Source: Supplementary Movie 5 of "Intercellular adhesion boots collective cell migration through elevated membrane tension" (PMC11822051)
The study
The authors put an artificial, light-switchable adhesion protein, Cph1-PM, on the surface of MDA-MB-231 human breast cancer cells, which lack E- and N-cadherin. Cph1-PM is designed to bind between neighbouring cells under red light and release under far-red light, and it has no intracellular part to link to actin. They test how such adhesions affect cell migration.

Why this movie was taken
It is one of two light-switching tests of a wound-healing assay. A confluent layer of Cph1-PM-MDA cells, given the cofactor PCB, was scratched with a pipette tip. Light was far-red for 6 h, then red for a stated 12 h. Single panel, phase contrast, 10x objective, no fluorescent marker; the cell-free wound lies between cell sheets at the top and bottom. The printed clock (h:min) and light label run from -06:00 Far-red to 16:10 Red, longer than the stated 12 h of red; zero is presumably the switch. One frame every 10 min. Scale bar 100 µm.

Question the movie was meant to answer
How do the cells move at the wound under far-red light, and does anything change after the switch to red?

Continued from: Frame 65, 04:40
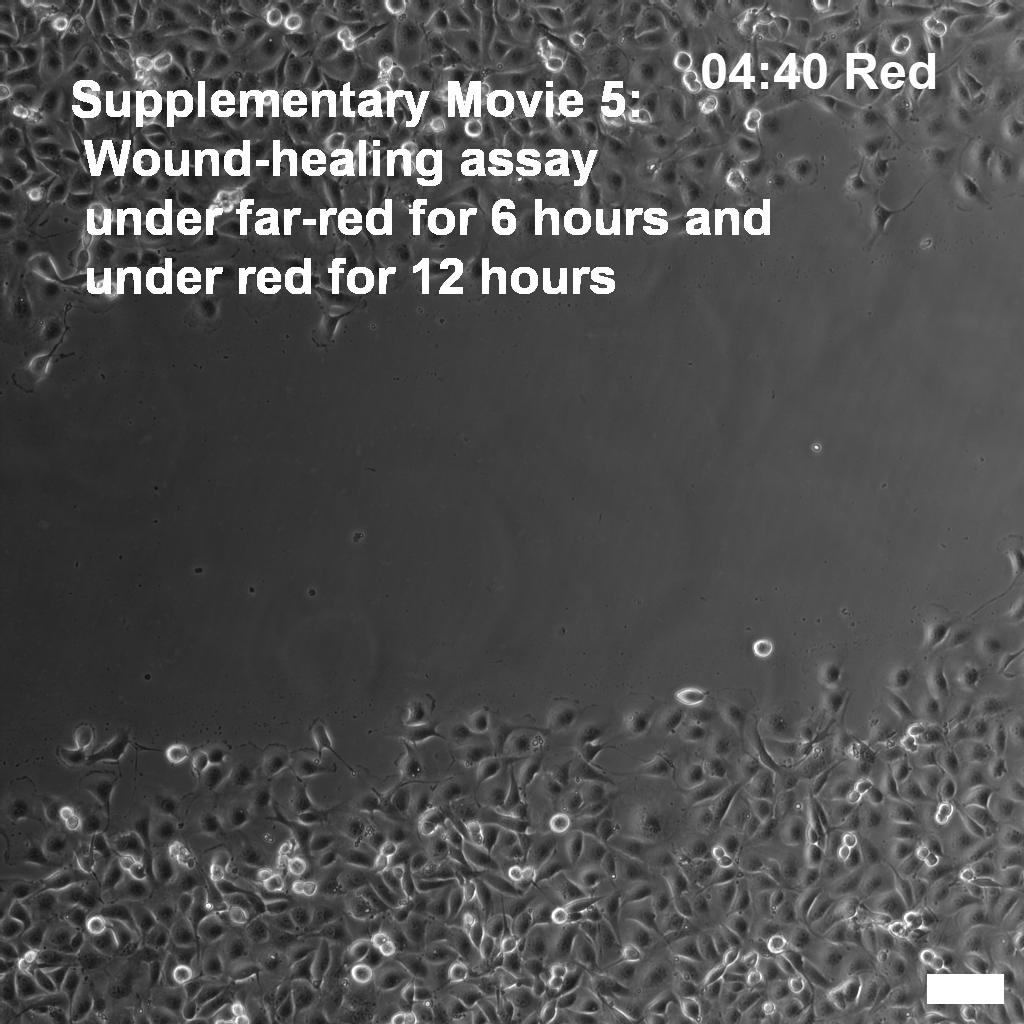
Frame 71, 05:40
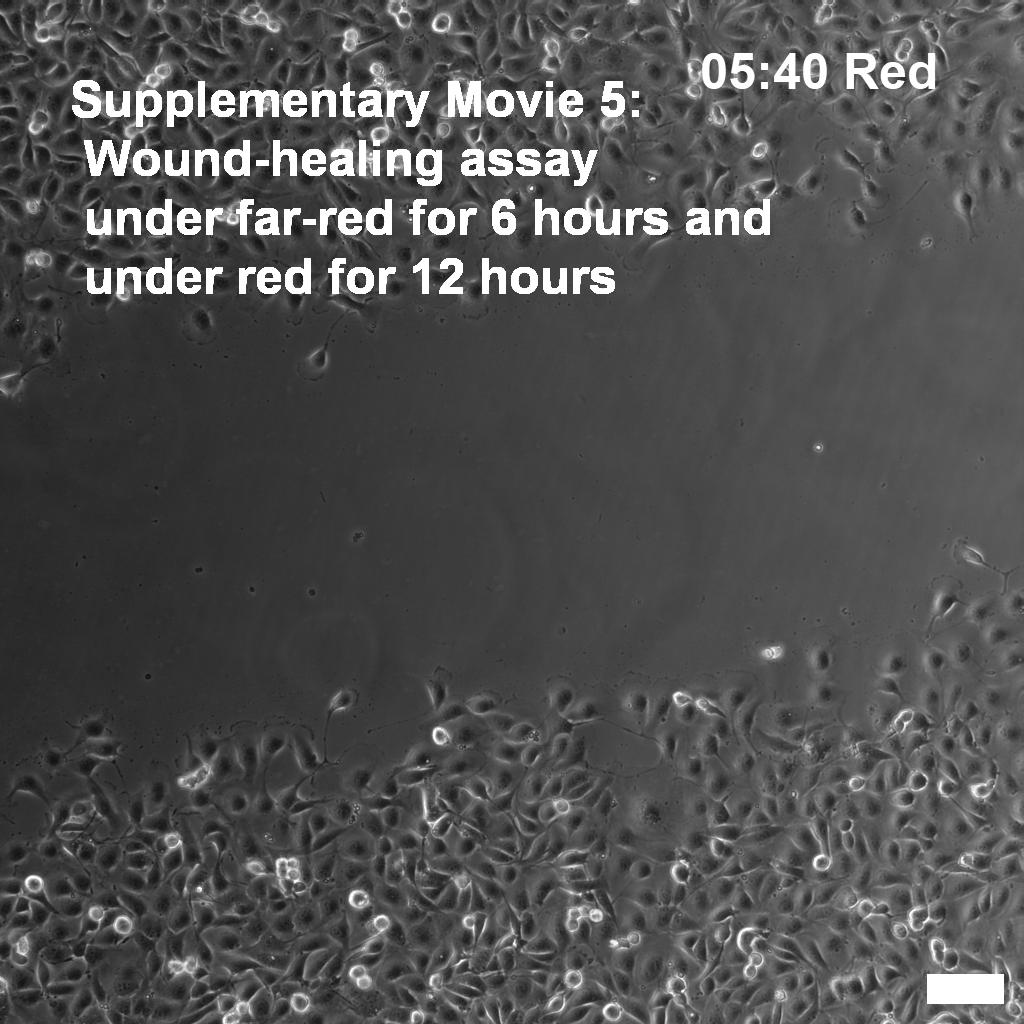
The front advances unevenly in this hour of red, by about 30 µm at one end of the lower margin, 20 µm in its middle and under 10 µm where edge cells have been dividing, as leaders pull ahead of followers that stay loosely linked by thin rears. One lower-edge leader crawled about 50 µm into the wound while its rear stayed anchored near the sheet, drawing out into a thread; an upper-edge cell made a similar teardrop. The rear, or the membrane contact at its end, is probably releasing slowly. Cph1-PM could hold that contact, but similar threads formed under far-red.

The rounded leader ahead of the sheet stayed in place and became a pair-like cluster by about 05:10, consistent with mitosis. The rounded edge cell was displaced some 40 µm backward and turned lumpy and elongated by about 05:40, probably dividing, while neighbours spread past it. Nearby, a spindle-shaped front cell rounded between 05:20 and 05:30 and shifted about 35 µm toward its neighbours. Recoil again suggests elastic tethers, not specifically the engineered bond. A broadly connected but ragged margin persists, with no clear increase in cohesion.

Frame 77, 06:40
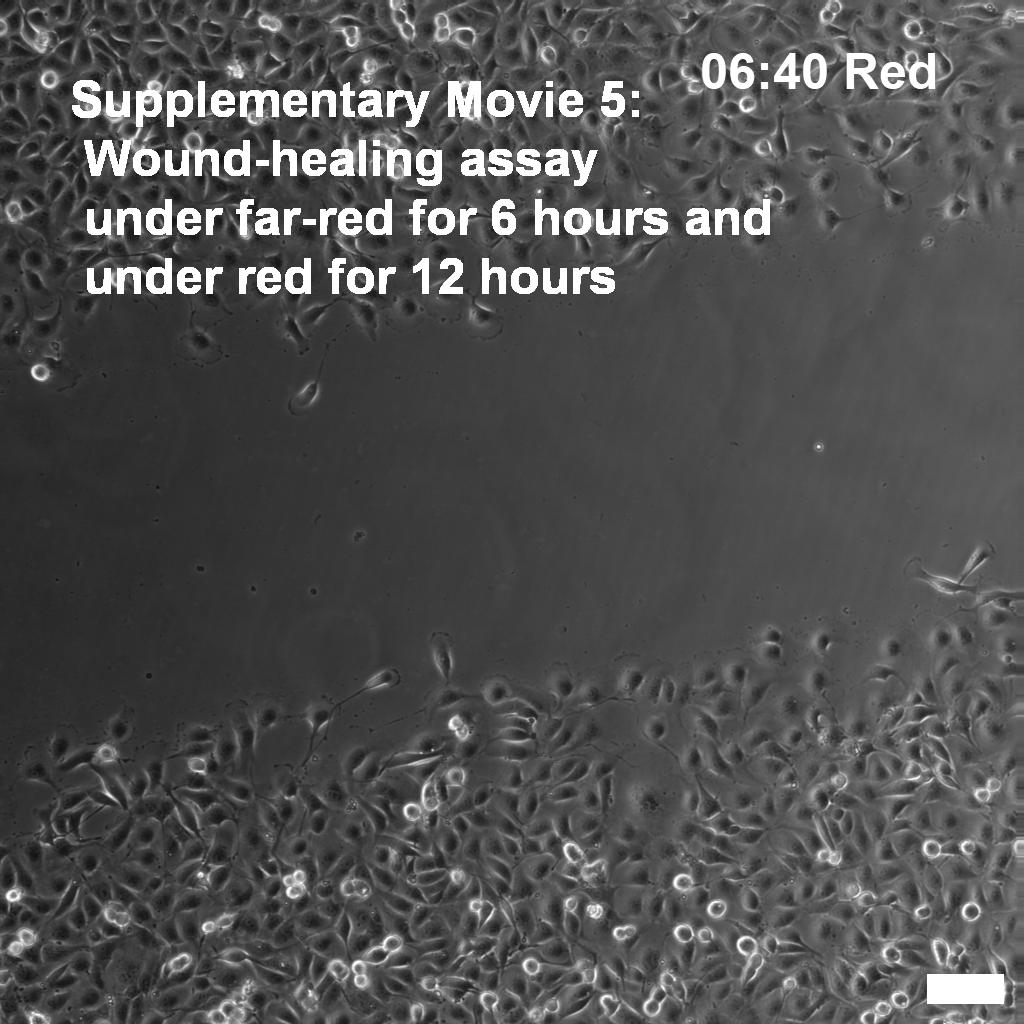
Leaders keep migrating under red, but some now draw followers out behind them, so parts of the front move as short, loosely linked files. The lower-edge leader with the long thread crawled about 60 µm along and into the wound; from about 06:10 a second cell moved out along the same path, and it now links the leader to the sheet by thin processes. Cph1-PM could be holding these membranes together, but following a neighbour's track or tether would look the same. The upper-edge teardrop also gained roughly 50 µm with its thread intact. Near the far end of the lower margin, two leaders point apart while their rears meet, as if protrusion were splitting them and contact held.

Most of the lower front still gained only about 15–30 µm. The pair ahead of the sheet had re-spread by about 06:30 as two flat daughters. The rounded edge cell blebbed from 06:00, then became two-lobed, probably late division. An upper-edge leader rounded by 06:20. Links persist, but they are not specific evidence of Cph1-PM.

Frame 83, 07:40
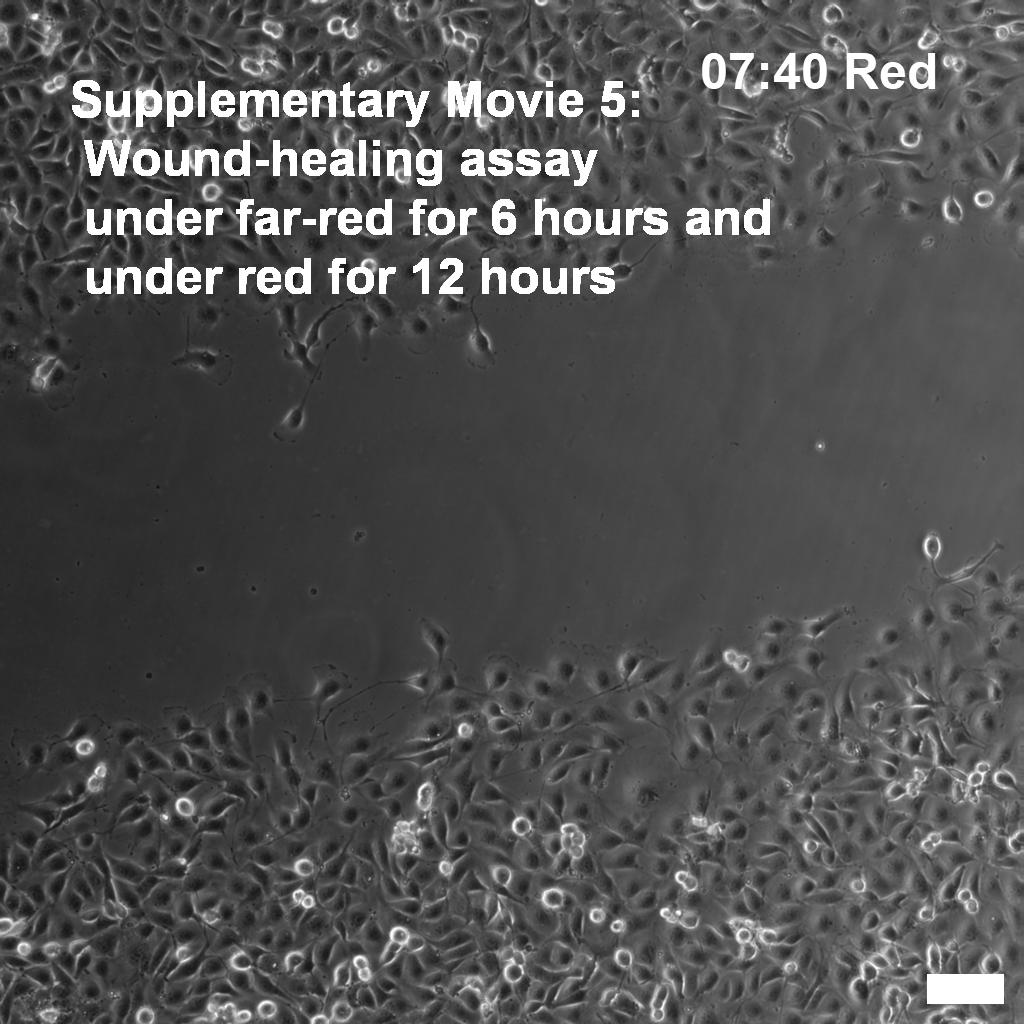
Under red, the cells keep invading as a ragged, loosely linked front. Central parts of the lower margin gained roughly 15–25 µm, similar to the earlier hourly gains, with no slowing to pin on Cph1-PM. Linked cells still choose their own directions: the long-thread leader crawled about 45 µm along the edge to meet another leader's base, while its follower moved a similar distance into the wound, stretching the link to over 100 µm. Such a thin process suggests a compliant membrane tether rather than a force-transmitting junction.

At the far lower edge, one diverging leader drew in its lamellipodium by 07:30 and is rounding at 07:40, still out ahead on a fine tail to its partner; it probably enters mitosis. Another margin cell rounded by 07:20 and looked paired by 07:40, consistent with mitosis.

Deeper in, two rounded cells broke into blebbing clusters, through death or blebbing around division; the cause is unclear. The two-lobed cell shrank to one small, bright body, so its division is not yet settled.

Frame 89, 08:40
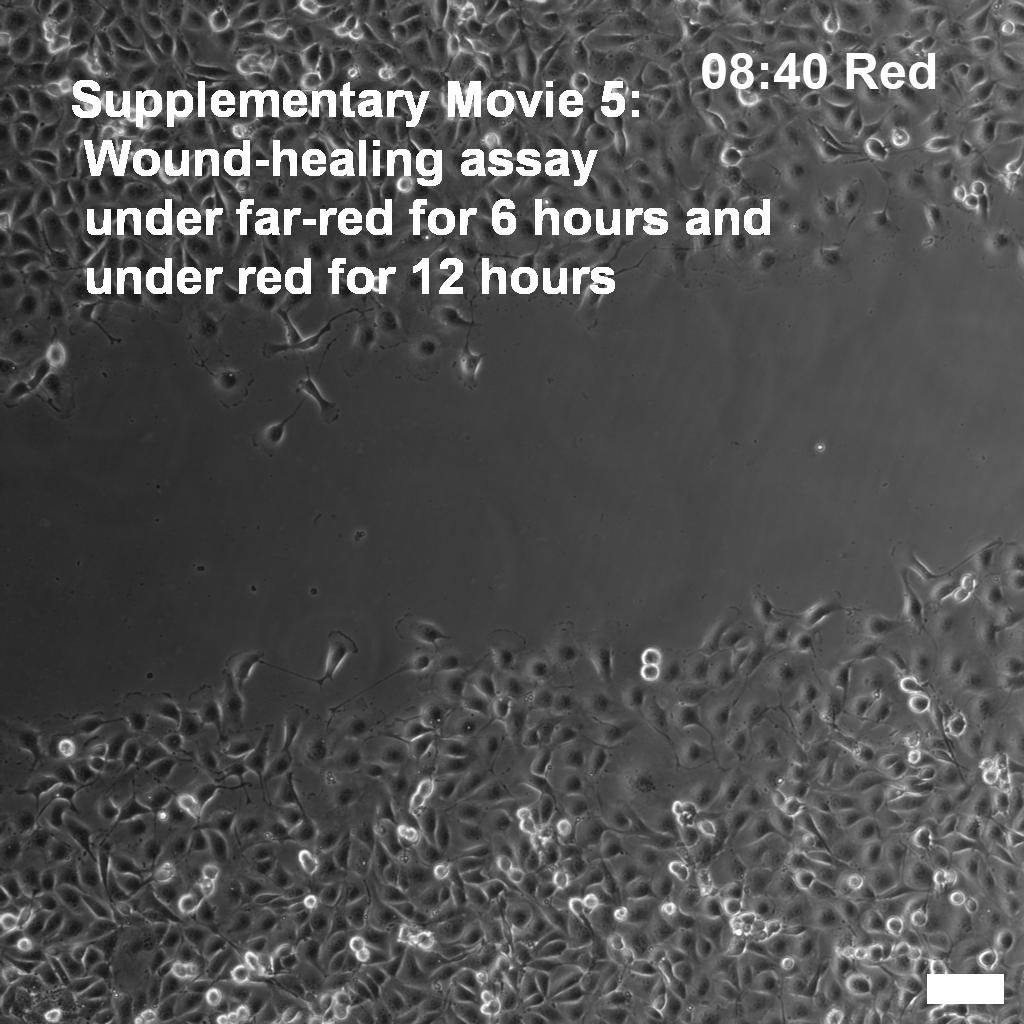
The far-edge leader that rounded ahead of the sheet has been pulled back. It moved about 70 µm toward the margin between 07:40 and 08:20, roughly 20 µm per 10 min, then became paired by 08:30, consistent with division. Mitotic rounding probably weakened its integrin grip, letting its tail to neighbours retract: at mitotic entry CDK1 triggers loss of kindlin and dismantles focal adhesions in other cells (PMC9106588). A Cph1-PM bond could hold that tail, but comparable far-red threads make it non-specific.

On the upper edge, a second cell crawled about 60 µm out behind the tethered teardrop. The leader gained only about 35 µm, so their link shortened, as in a loose file. On the lower edge, the former follower advanced about 45 µm and appears tethered to another emerging leader.

The earlier dividing pair re-spread by about 08:10. Another edge cell rounded by 08:20 and looked paired at 08:30, probably through division. The central lower front gained roughly 15–25 µm, still ragged, with no clear cohesive change under red.

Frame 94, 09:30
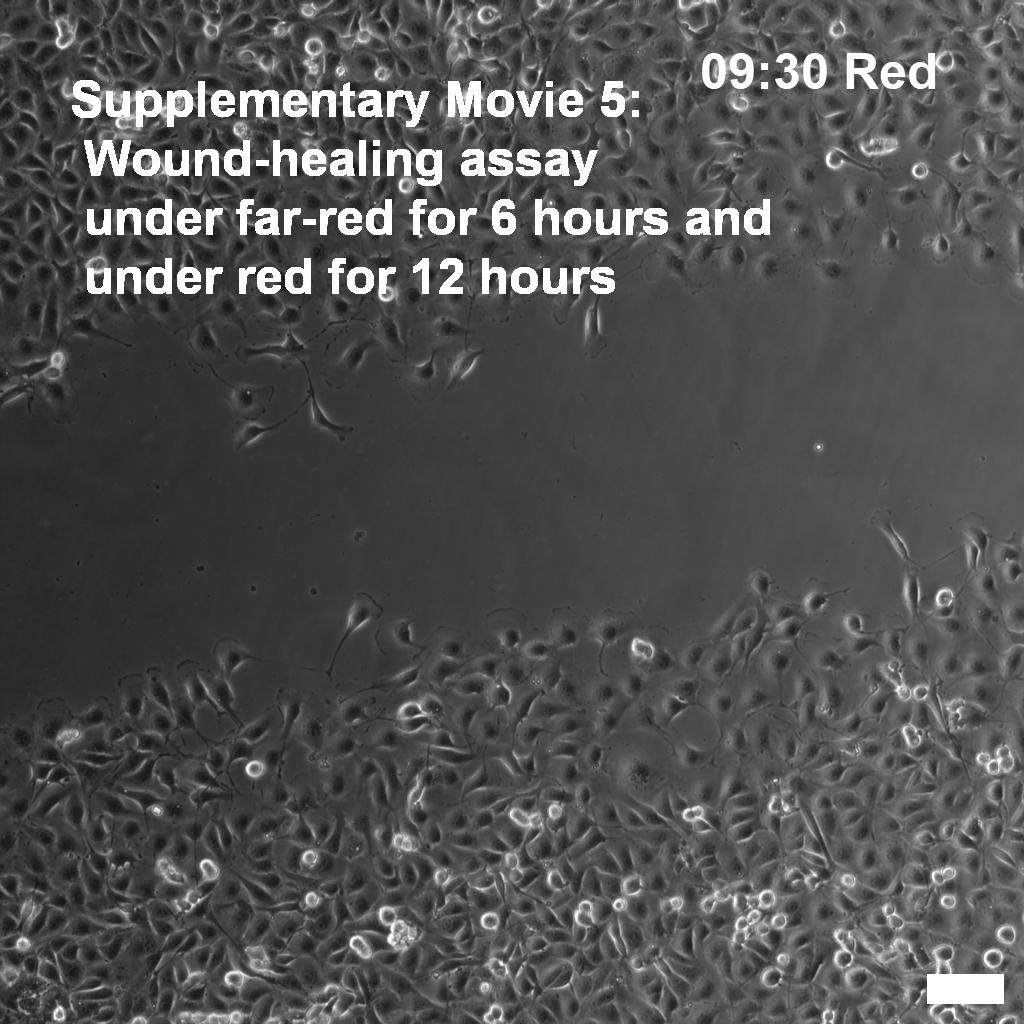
The cells still move as linked individuals under red. The former follower on the lower edge crawled about 60 µm into the wound while its rear end stayed almost fixed near the sheet, stretching into a tail about 80–90 µm long. Its side thread to the neighbouring leader has thinned, and that link did not make the two travel together. The upper-edge file is fanning apart: both cells advanced roughly 30–40 µm in different directions, still joined by fine processes. Protrusion therefore outpaces rear release; Cph1-PM may hold these contacts, but substrate-stuck tails could look the same.

Behind the lower front, a smooth, round area opened from about 09:00 and was about 70 µm wide by 09:30, bordered by thin, curved cells. It is probably a gap opened by neighbours pulling apart, although a very flat cell is possible.

The edge pair from 08:30 turned into a lumpy, blebbing body at 08:50 and was smoother by 09:30 without spreading as daughters, so my division reading is less secure. The central front gained about 15–30 µm, with no clear gain in cohesion.

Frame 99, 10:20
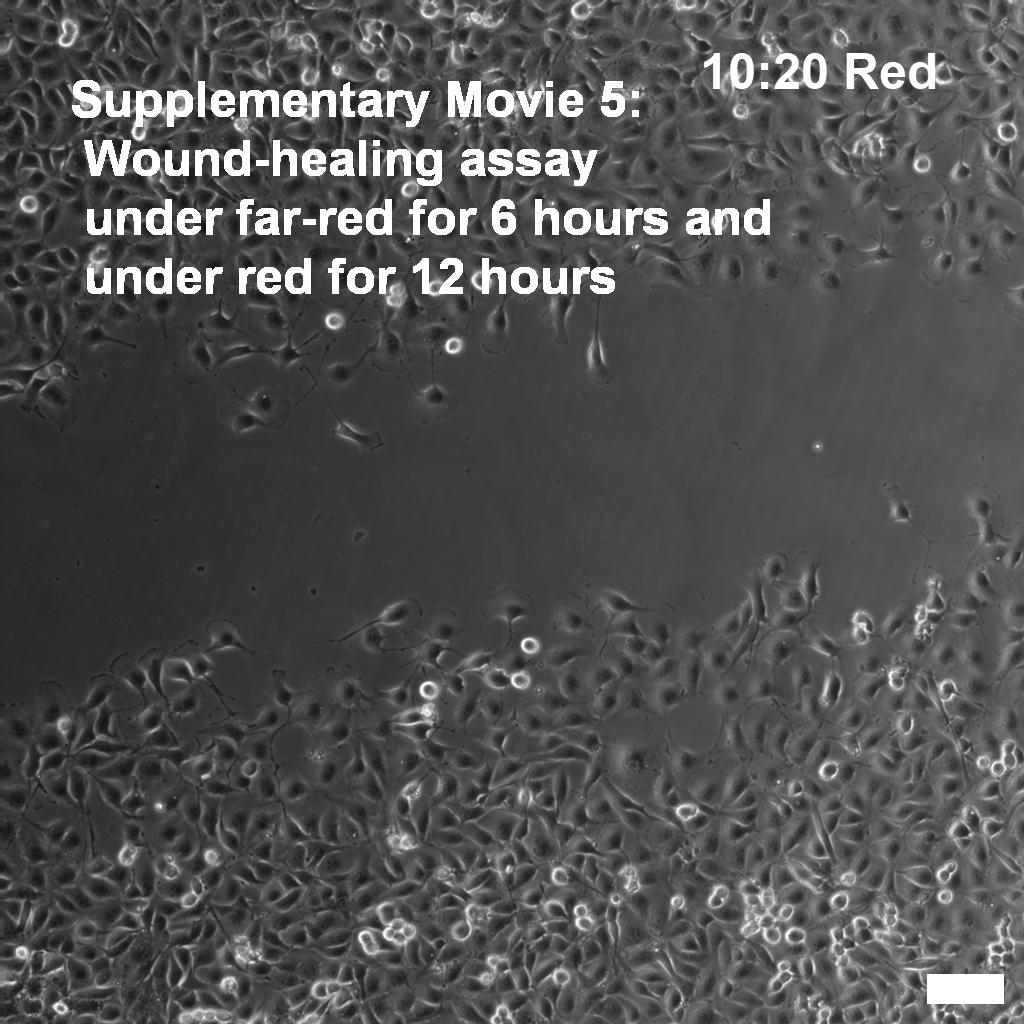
Linked cells under red are still releasing and changing partners rather than travelling as units. The lower-edge leader crawled about 50 µm along the wound, and the end of its long tail, nearly fixed before, slid about 40 µm into the wound. Its rear anchorage has therefore yielded, whether integrin-based or Cph1-PM-held. A neighbour crawled sideways to meet it. On the upper edge, one file member moved about 50 µm with its thread stretched to roughly 100 µm.

At the far lower edge, the follower behind a leader rounded between 09:40 and 09:50 and appears to have retreated 30–40 µm, while the leader stayed out on a thin thread. Their link did not keep them together.

Several edge cells rounded, probably for mitosis. Behind the front, a round cell became a pair by 09:40 and re-spread by 10:20, a clear division. The doubtful 08:30 pair also lost its rounded shape by about 10:00, probably by re-spreading, so division is plausible again. The central front gained roughly 15–30 µm, with no clear slowing or cohesion.

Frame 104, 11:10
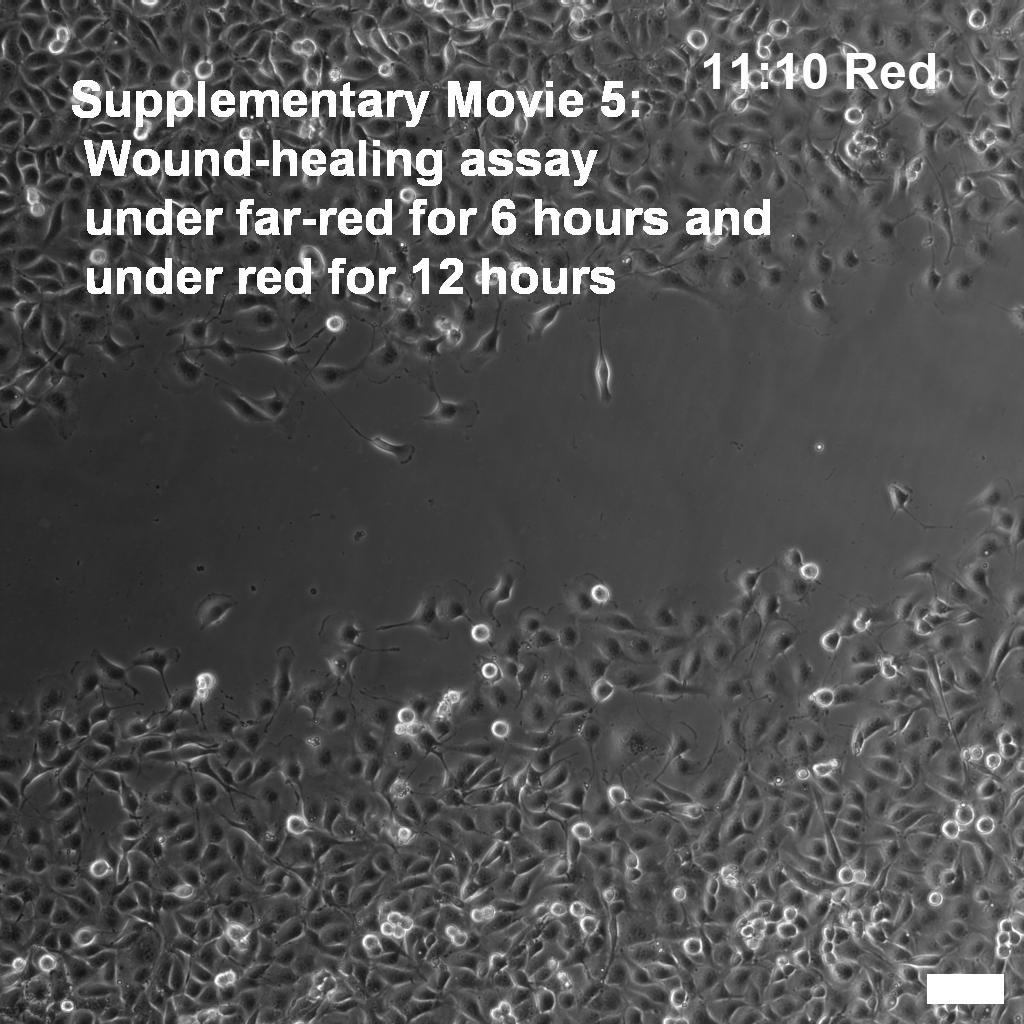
Under red light, leaders keep working loose from their neighbours, so any Cph1-PM contacts remain breakable. One lower-edge leader with a curved lamellipodium crawled about 40 µm into the wound and is now separate, with no visible tether. A cell behind it rounded by 10:40, looked paired at 11:00 and is now lumpy; division or blebbing could explain this. Nearby, two cells pulled apart along a straight process by 10:50, and by 11:10 a gap separated the process from one of them. The contact apparently failed before the process did. Other links hold: the far-edge leader's thread still ran to its partners at 11:00 and only looks incomplete at 11:10, and the upper spindle cell keeps its thread.

Two rounded cells behind the front became pairs by 10:30 and 10:40, then re-spread. Another edge cell rounded by 10:50 and shifted about 50 µm sideways within 20 minutes, probably pulled by tethers as its grip weakened.

A neighbour's curved protrusion now enters the smooth area, supporting a gap. The central lower front gained about 15 µm; rounded edge cells could contribute, so Cph1-PM slowing is unproven.

